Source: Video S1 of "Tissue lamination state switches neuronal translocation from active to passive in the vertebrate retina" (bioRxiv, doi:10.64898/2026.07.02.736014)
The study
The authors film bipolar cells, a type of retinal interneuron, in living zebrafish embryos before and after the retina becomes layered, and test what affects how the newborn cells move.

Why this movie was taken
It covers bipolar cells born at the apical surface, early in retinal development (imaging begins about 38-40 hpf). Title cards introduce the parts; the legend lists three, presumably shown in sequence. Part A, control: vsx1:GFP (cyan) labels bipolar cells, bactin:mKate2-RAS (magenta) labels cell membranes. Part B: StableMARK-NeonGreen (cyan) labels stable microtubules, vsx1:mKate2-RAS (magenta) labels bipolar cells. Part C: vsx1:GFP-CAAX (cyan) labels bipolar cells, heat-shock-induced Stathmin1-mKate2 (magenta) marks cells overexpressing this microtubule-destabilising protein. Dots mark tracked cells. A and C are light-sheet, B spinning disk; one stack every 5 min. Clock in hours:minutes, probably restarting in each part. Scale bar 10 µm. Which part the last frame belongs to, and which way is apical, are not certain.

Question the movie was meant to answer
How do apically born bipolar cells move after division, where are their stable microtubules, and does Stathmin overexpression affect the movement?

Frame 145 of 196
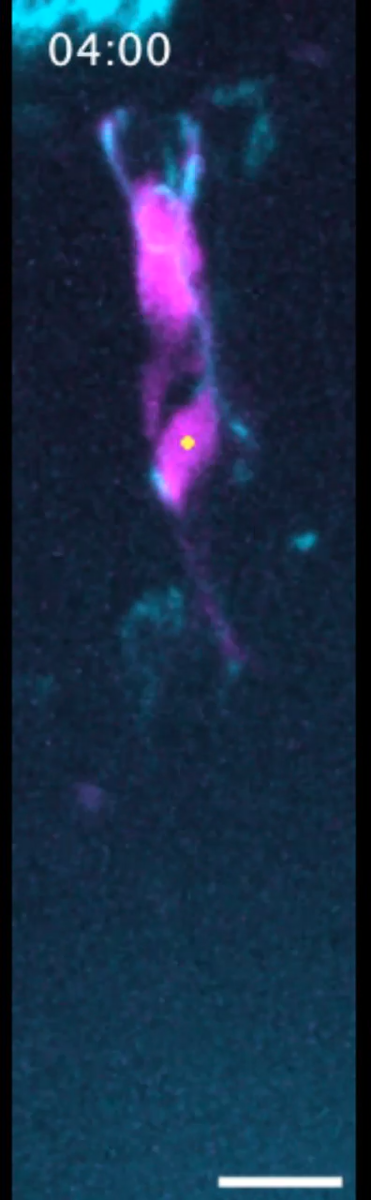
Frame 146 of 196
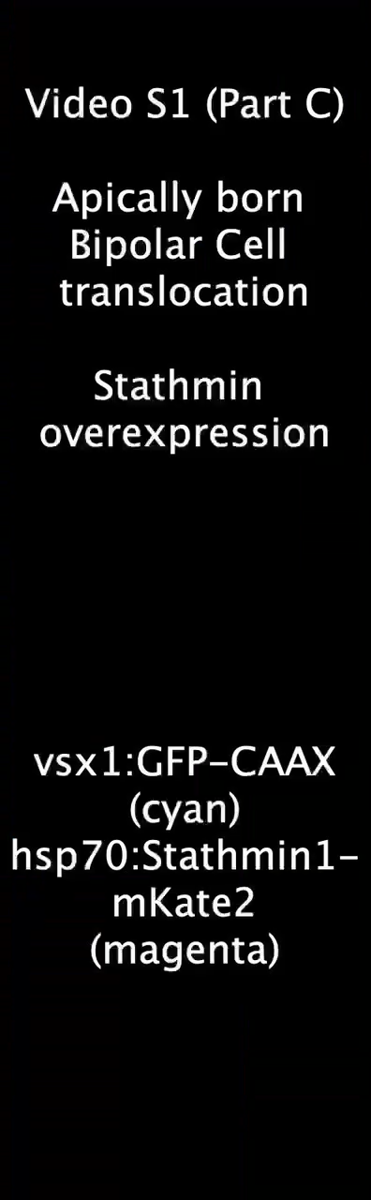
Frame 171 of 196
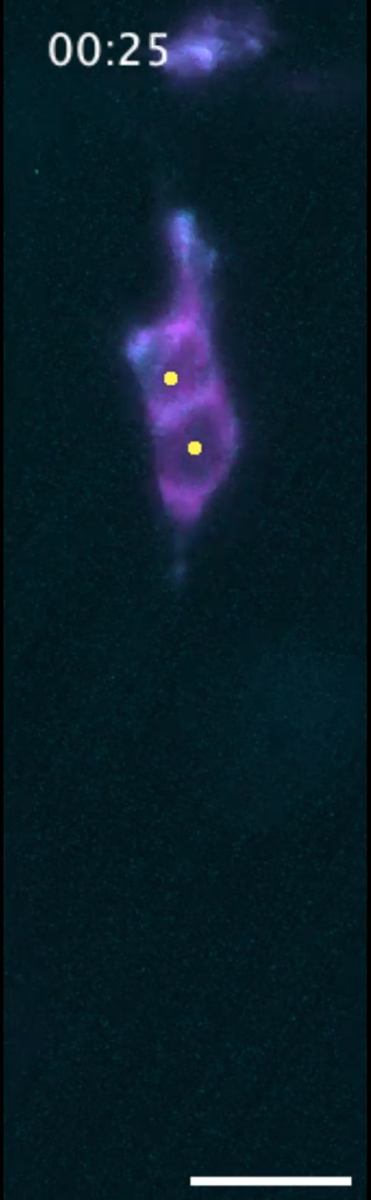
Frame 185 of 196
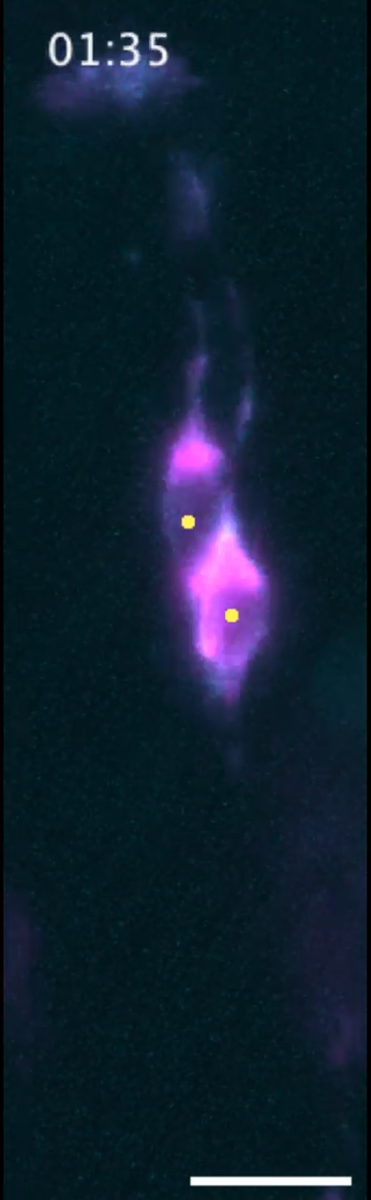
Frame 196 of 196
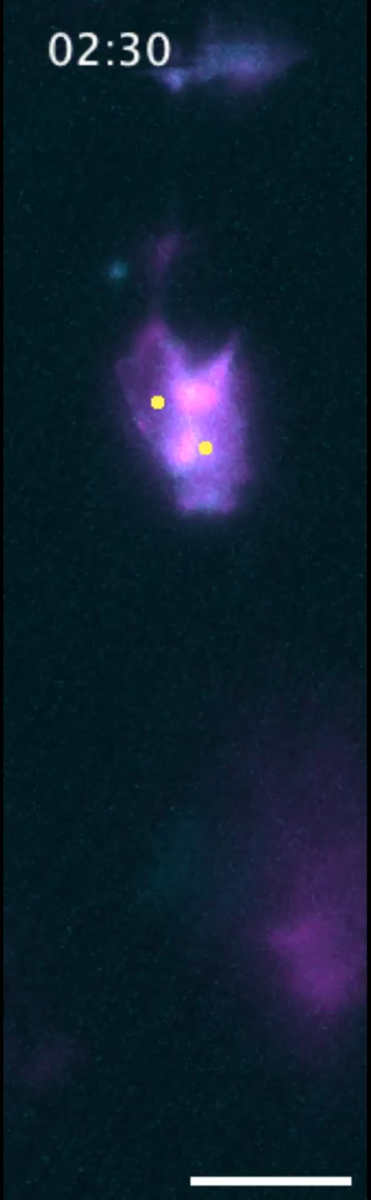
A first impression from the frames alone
Stathmin1-rich cytoplasm switches sides of the nucleus as the soma moves back and forth. Seen: the more basal sister has its brightest Stathmin1-mKate2 basally at 00:35 and 01:05, apical to and beside the nucleus at 01:30-01:35, and basally again at 02:00. The more apical sister keeps an apical cap in most of these views. At 01:05 and 02:00 the two caps therefore face away from each other. Inference: the nucleus may slide inside the soma, displacing the cytoplasm, or the organelle and centrosome side may not be fixed. The dots follow the dim nuclei, so part of the tracked oscillation could be nuclear movement within a cell rather than whole-cell movement. Weak microtubules might loosen the link between nucleus and centrosome. The side does not map simply onto advance or retreat, and the cap may just be thick cytoplasm.

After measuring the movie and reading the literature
Bright cytoplasm around a nerve-cell nucleus changes sides
In one pair of newborn fish retinal nerve cells, the brightest cytoplasm appears now above and now below the lower cell's nucleus, but a membrane label usually shows the same pattern, so it is not a feature of the Stathmin protein, and without depth data a changed view cannot be told from a moving nucleus.

Three tests that would settle the cause cannot be run on these files: nuclear position in 3D, a centrosome marker, and a free-mKate2 control. One test of my own depth reading came out against it. What follows concerns one cell of one sister pair.

Newborn bipolar cells are spindle-shaped, with a nucleus that excludes much of the Stathmin1-mKate2. Spare cytoplasm therefore shows as bright lobes above and below it. The first reader's views are correct: basal at frames 173 and 179, apical at 184-185, basal at 190. In frames 173-190 the lobe is basal in 9 of 18, apical in 5 and near even in 4. Other frames show it is not a single switch: basal at 186-187, apical at 189, basal at 190-192, both ends at 193-195. Asymmetry changes sign 10 times in 25 steps, not clearly fewer than chance, and is unrelated to movement.

The membrane marker, GFP-CAAX, favours the same end in 23 of 26 frames, with rank correlation 0.90. The same measurement on Part B, with different labels, gives 0.27, so the match is not forced by the method. The lobe shows where cell volume appears, and nothing is specific to Stathmin.

Why the volume changes end is not resolved. In frames 171-183 the two nuclei brighten and dim in opposition in both colours (-0.71 and -0.73). The upper rises from 40 to about 150 between frames 174 and 179 while the lower falls from 104 to 55. Expression is unlikely to do this, and the sisters keep their left-right order, so a tilt or depth shift is likely there; Methods describe projected substacks. But the opposition disappears in 184-195, where the clearest reversals lie, and lobe side does not follow sister brightness (r=-0.16). In frames 185, 188-189 and 193-194 the apical lobe looks like the lower cell's own, and the dot-to-edge distance hints at nuclear offset (r=0.38, p=0.054). I put a changing view at about 55% and real nuclear or shape change at about 40%. Both predict that the two labels move together.

A flipping centrosome or organelle has no support; neither is labelled. Mouse rods keep the MTOC at the top of the apical process while nuclei oscillate, and in glioma cells nocodazole makes nuclear oscillation rarer.

The paper prints this pair in Figure 2F without remarking on lobes and plots only displacement statistics. Dots were meant to mark cell-body centres. None of the three other movies is a fair test.

Verdict: visible alternation in one cell, not Stathmin-specific, cause unresolved, low interest.

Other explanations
1. Real change of nuclear position or soma shape, about 40%. For: the cell's own apical lobes; edge correlation r=0.38 (p=0.054). It also predicts that both labels shift together, so the membrane control does not separate it from the leading reading. Against: no relation to step direction, though sliding need not follow direction. Decisive test, 3D nucleus-to-outline offset, cannot be run here. 
2. Centrosome or organelle side flipping through Stathmin, about 2%. Neither is labelled in Part C; nothing specific to Stathmin seen; no control. 
3. Sisters exchanging places, about 2%. Nuclear brightness ranks do swap (upper dim 173-176, bright 177-182), but the lower dot is to the right in all 30 frames with two dots, and the 176-177 swap would need about a 9 µm upward jump in 5 min. 
4. Display saturation or sister overlap alone, about 1%. Contributes, but the two-label match survives excluding those frames.

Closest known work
PMC8356022 (passages read), nearest: rod nuclei in mouse retina oscillate repeatedly; microtubule dynamics are not required and the MTOC stays at the top of the apical process. Same: back-and-forth soma motion in a retinal neuron with an apical process. Differs: rods, mouse, no Stathmin, and the nucleus nearly fills the soma. It cautions against assuming a flipping centrosome.
PMC3972233 (passages read): nuclei of elongated C6 glioma cells oscillate inside the cell; nocodazole lowers the share oscillating (26% vs 51%). Same: bipolar shape, nucleus sliding in cytoplasm. Differs: cultured glioma, and microtubule loss reduces oscillation.
PMC5767219 (passages read): review; centrosome and stable microtubules sit in the apical process of ganglion cells.
Left as new: nothing established; only an unexplained alternation in one Stathmin1 cell. Not opened: PMC11310688, PMC7362644. Primary Stathmin reports in ganglion cells and photoreceptors were not found in the open search.

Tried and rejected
Went against my own depth reading: lobe side versus sister brightness ratio, none (r=-0.16, p=0.43); opposed nuclear brightness lost after frame 183. Lobe side versus movement: none. Red left after fitting green: up to about 0.7 log2 units, no clear switch. Shared video coding as the source of the two-label match: tested on Part B, r=0.27 versus 0.90, so not a sufficient cause. Automated nucleus finding: failed, not used. Sister exchange: rejected on constant left-right order. Apical-surface signal as drift check: varied, no verdict. The novelty label "artefact" is a judgement on the most likely cause, not a demonstrated one.

